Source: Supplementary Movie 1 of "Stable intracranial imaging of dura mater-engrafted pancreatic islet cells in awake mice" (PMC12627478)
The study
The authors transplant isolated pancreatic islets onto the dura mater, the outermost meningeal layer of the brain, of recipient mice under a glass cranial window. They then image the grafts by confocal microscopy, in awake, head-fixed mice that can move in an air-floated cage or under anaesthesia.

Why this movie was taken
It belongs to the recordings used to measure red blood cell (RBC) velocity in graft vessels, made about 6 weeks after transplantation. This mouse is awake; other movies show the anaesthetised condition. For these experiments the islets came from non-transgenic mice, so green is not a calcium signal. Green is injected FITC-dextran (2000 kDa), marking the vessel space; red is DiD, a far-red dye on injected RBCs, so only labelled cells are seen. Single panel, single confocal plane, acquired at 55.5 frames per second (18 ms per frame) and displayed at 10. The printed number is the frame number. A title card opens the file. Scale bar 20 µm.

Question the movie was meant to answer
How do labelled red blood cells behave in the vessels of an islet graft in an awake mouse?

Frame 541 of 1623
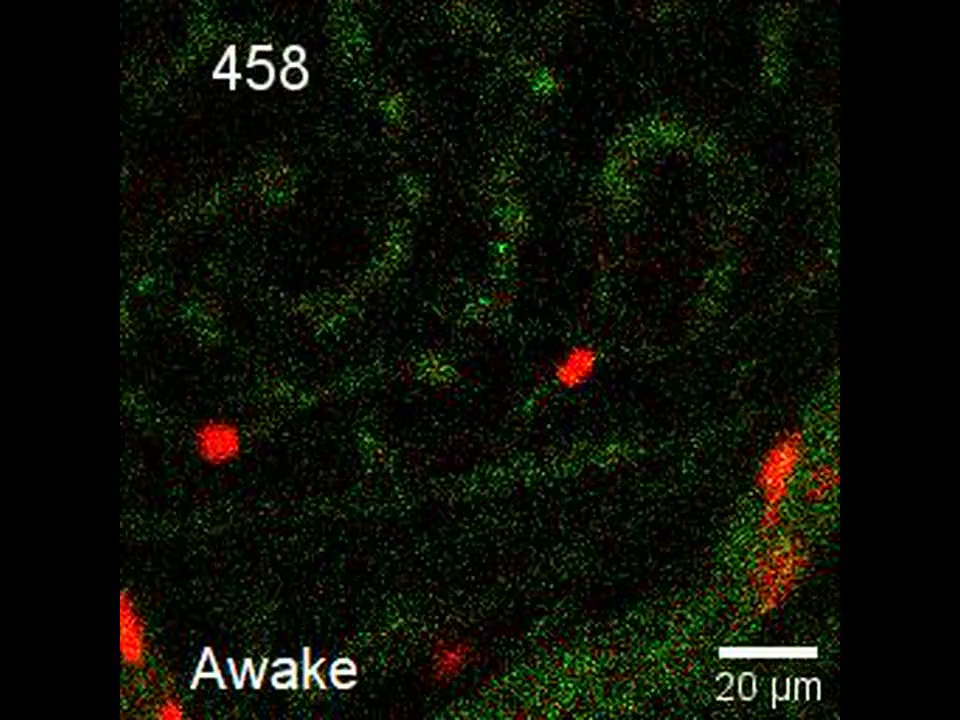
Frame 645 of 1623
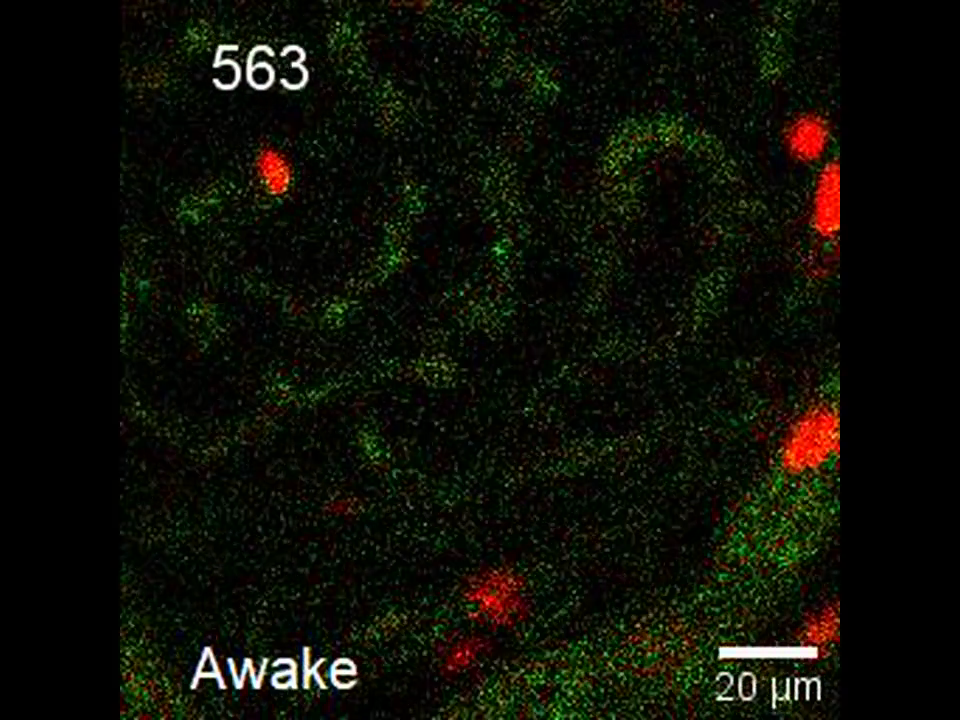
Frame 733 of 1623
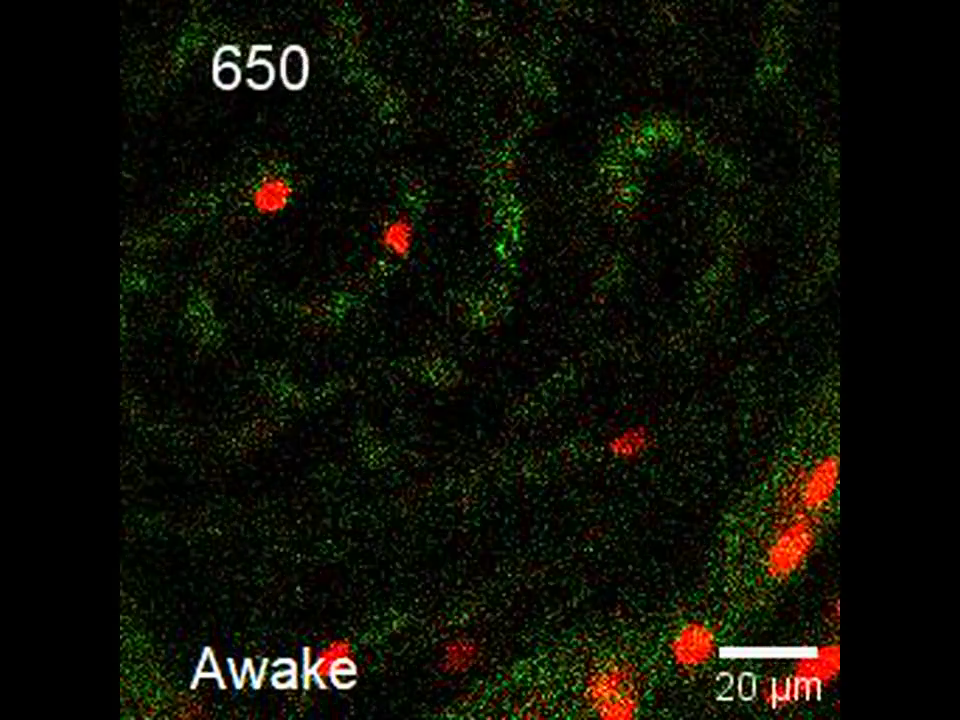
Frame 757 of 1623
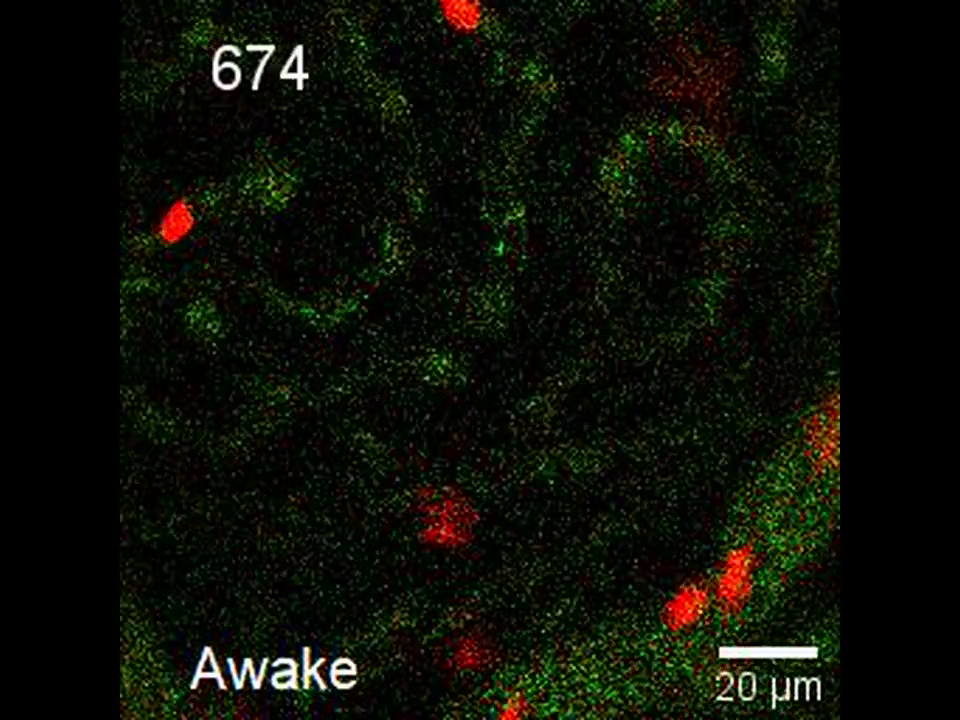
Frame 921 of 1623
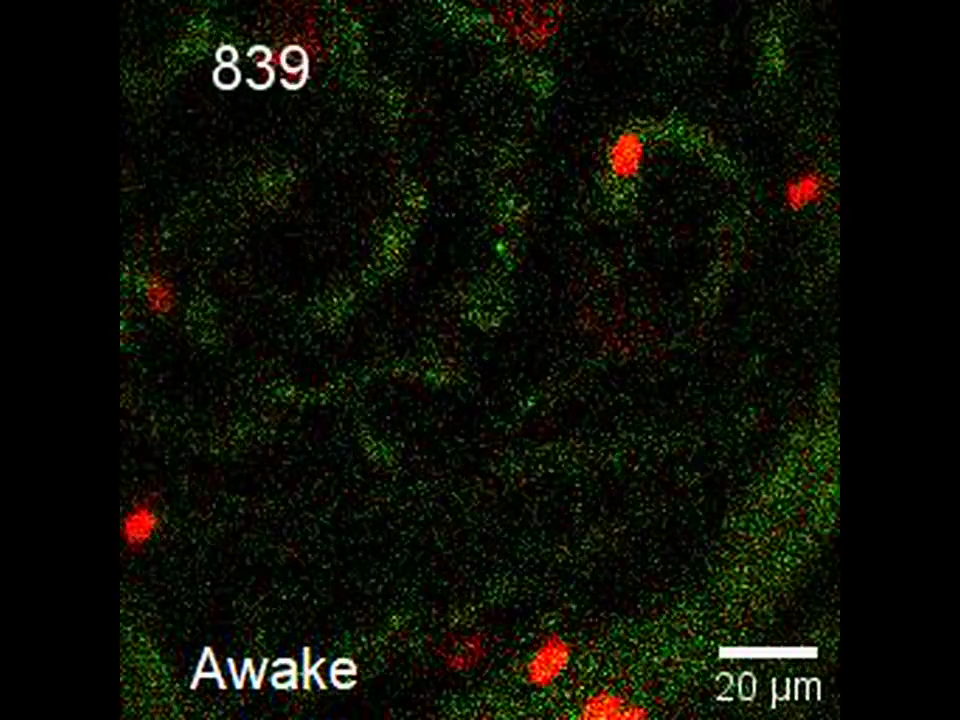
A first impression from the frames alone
One red cell stalls for about 1.7 s, then leaves in jerks, at a site that slows or poses other cells the same way. The DiD-labelled cell is present in every stored image, keeps one slanted shape, moves about 15 µm, pauses again and leaves, while neighbouring routes flow. Other cells clear the site in one to four images. A cell at frame 417 has almost the same place and slant without stalling, and between frames 463 and 465 a cell there moves only about 6 µm in 54 ms. This suggests a fixed tight turn or narrowing that sets how cells enter, with an added transient obstacle in this one case. Brief capillary stalls in a revascularised islet graft of an awake animal could matter for hormone delivery.

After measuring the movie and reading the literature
One red-cell stall, with an unseen cell ahead
Once, in one capillary of a transplanted islet in one awake mouse, a labelled red cell stopped for about 1.7 seconds while a dark, unlabelled object stood about 28 µm ahead of it, appearing in the same image and leaving just before the red cell was released, which fits a brief stop of that whole stretch better than a tight turn, though what caused the stop is untested.

What cannot be tested here comes first: the dark object's identity, whether it blocked the vessel, and how often this happens. Everything below is one event (1 cell, 1 capillary, 1 mouse).

The stall is real. A labelled red cell sits at the end of a graft capillary in all 32 stored images from frame 637 to 730, about 1.67 s, with constant size and tilt. It then jumps about 15 µm in 54 ms, pauses for another 0.27 s and accelerates away. Of 2148 linked tracks, only two outlast three stored images, and both are this cell. The field does not drift, and labelled cells elsewhere in the graft pass as usual.

The green channel adds what the first reader missed. In the same stored image in which the red cell stops, a dark gap 5-7 µm long appears about 28 µm downstream. It holds neither dextran nor red dye, so it is most simply an unlabelled blood cell. It stands for about 1.4 s while the plasma behind it brightens to 1.6 times its usual level; both values lie outside all control windows. It is the largest of 39 lasting dark patches in the scanned vessels. It leaves view at about frame 724, and the red cell is released at 733-736.

This favours a stop of the whole stretch over one set by a turn at the cell's own position. The shared tilt at the tip recurs, but probably reflects the vessel leaving the focal plane; general slowing there is not shown (4 of 32 detections).

Against the dark cell as plug: it accompanies only one of the cell's two pauses, it creeps about 2 µm while the red cell holds, and it is no larger than a red cell. It may have been frozen in a column stopped elsewhere. Backscatter is slightly dark, giving no support for a leukocyte. Two other slow dark gaps crossed this limb with no labelled cell behind them, so they test nothing about blocking.

It does not repeat: 0 of 1 independent recordings. Movie 2 is the same recording; Movies 3 and 4 are one isoflurane recording of another field, with a longest pause of about 0.22 s.

Fig. 3 and the passages read report velocities and no stalls. Brief stalls are known in awake mouse cortex (PMC12340613), and leukocyte plugging is an accepted cause. My searches showed none in islet grafts. A known phenomenon, seen once in a new setting.

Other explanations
1) Flow stop set elsewhere out of view (pressure balance, another plug, pericyte constriction), the dark gap being an unlabelled red cell frozen in the column. For: gap and RBC arrest in the same image, gap is red-cell sized, and the RBC pauses again at 736-751 with no visible gap. Against: the gap leaves before the RBC is released. About 35%.
2) First reader's model, a tight turn or narrowing at the tip plus a transient obstacle there. For: shared pose; gap creeps while the RBC holds. Against: the pose is also what a vessel turning out of plane would give (inference); slowing at the site not shown (4 of 32); a standing object 28 µm away. The second pause is 15 µm from the tip. About 15%.
3) Adhesion of an injured ex vivo labelled RBC. For: two pauses by the same labelled cell at two places. Against: simultaneous unlabelled standing gap. About 5%.
4) Several cells replacing one another: 1 centroid, angle and area over 32 successive stored images. Two of every three images are not stored, so exchange within 36 ms is not formally excluded. Under 2%.
5) Motion, frozen frames, focus: other cells move, counter advances, drift at most 0.4 px. Under 1%.

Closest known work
Nearest opened: PMC12340613, stalls of mostly very brief duration in single cortical capillaries of healthy awake mice, with rapid oxygen falls. Same: seconds-long single-capillary stall in an awake mouse. Differs: brain cortex, flux by point measurement. Left as new: one instance in a revascularised islet graft, with the standing dark gap visible ahead of the labelled cell.
PMC8962364 (opened): capillary stalling after pericyte loss, and cites leukocyte plugging as a cause. Same: candidate mechanism. Differs: brain, OCT.
PMC8142941 (opened): fluorescent-RBC tracking in native mouse islets under anaesthesia; no stall in the passages returned.
PMC10495839 (opening only): detection of brief brain capillary stalls.
PMC6501506 (Erdener 2019; not available; known from the reference list).
Five searches on islets or islet grafts showed no such report in titles and openings; that is not proof of absence.

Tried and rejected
Slowing at the tip: not shown, 4 of 32 detections; 126 slow links field-wide against 100 by chance. Labelled-cell flux in the segment during the stall: uninformative, the stalled cell dominates the count. Temporal autocorrelation of limb green: only modestly raised in the stall windows (0.32, 0.27; up to 0.16 elsewhere), too noisy. Backscatter at the gap: slightly dark, outside the control range but not decisive, and against a bright granular cell. Gap as a cause of every pause: came out against, 1 of 2 pauses. Movie 2 as a replicate: same recording. Isoflurane green scan: 61 small dark patches, largest 75 voxels, at the image edge; different vessels and brightness, so no rate comparison. A dark gap was not looked for ahead of the 0.22 s isoflurane pause.

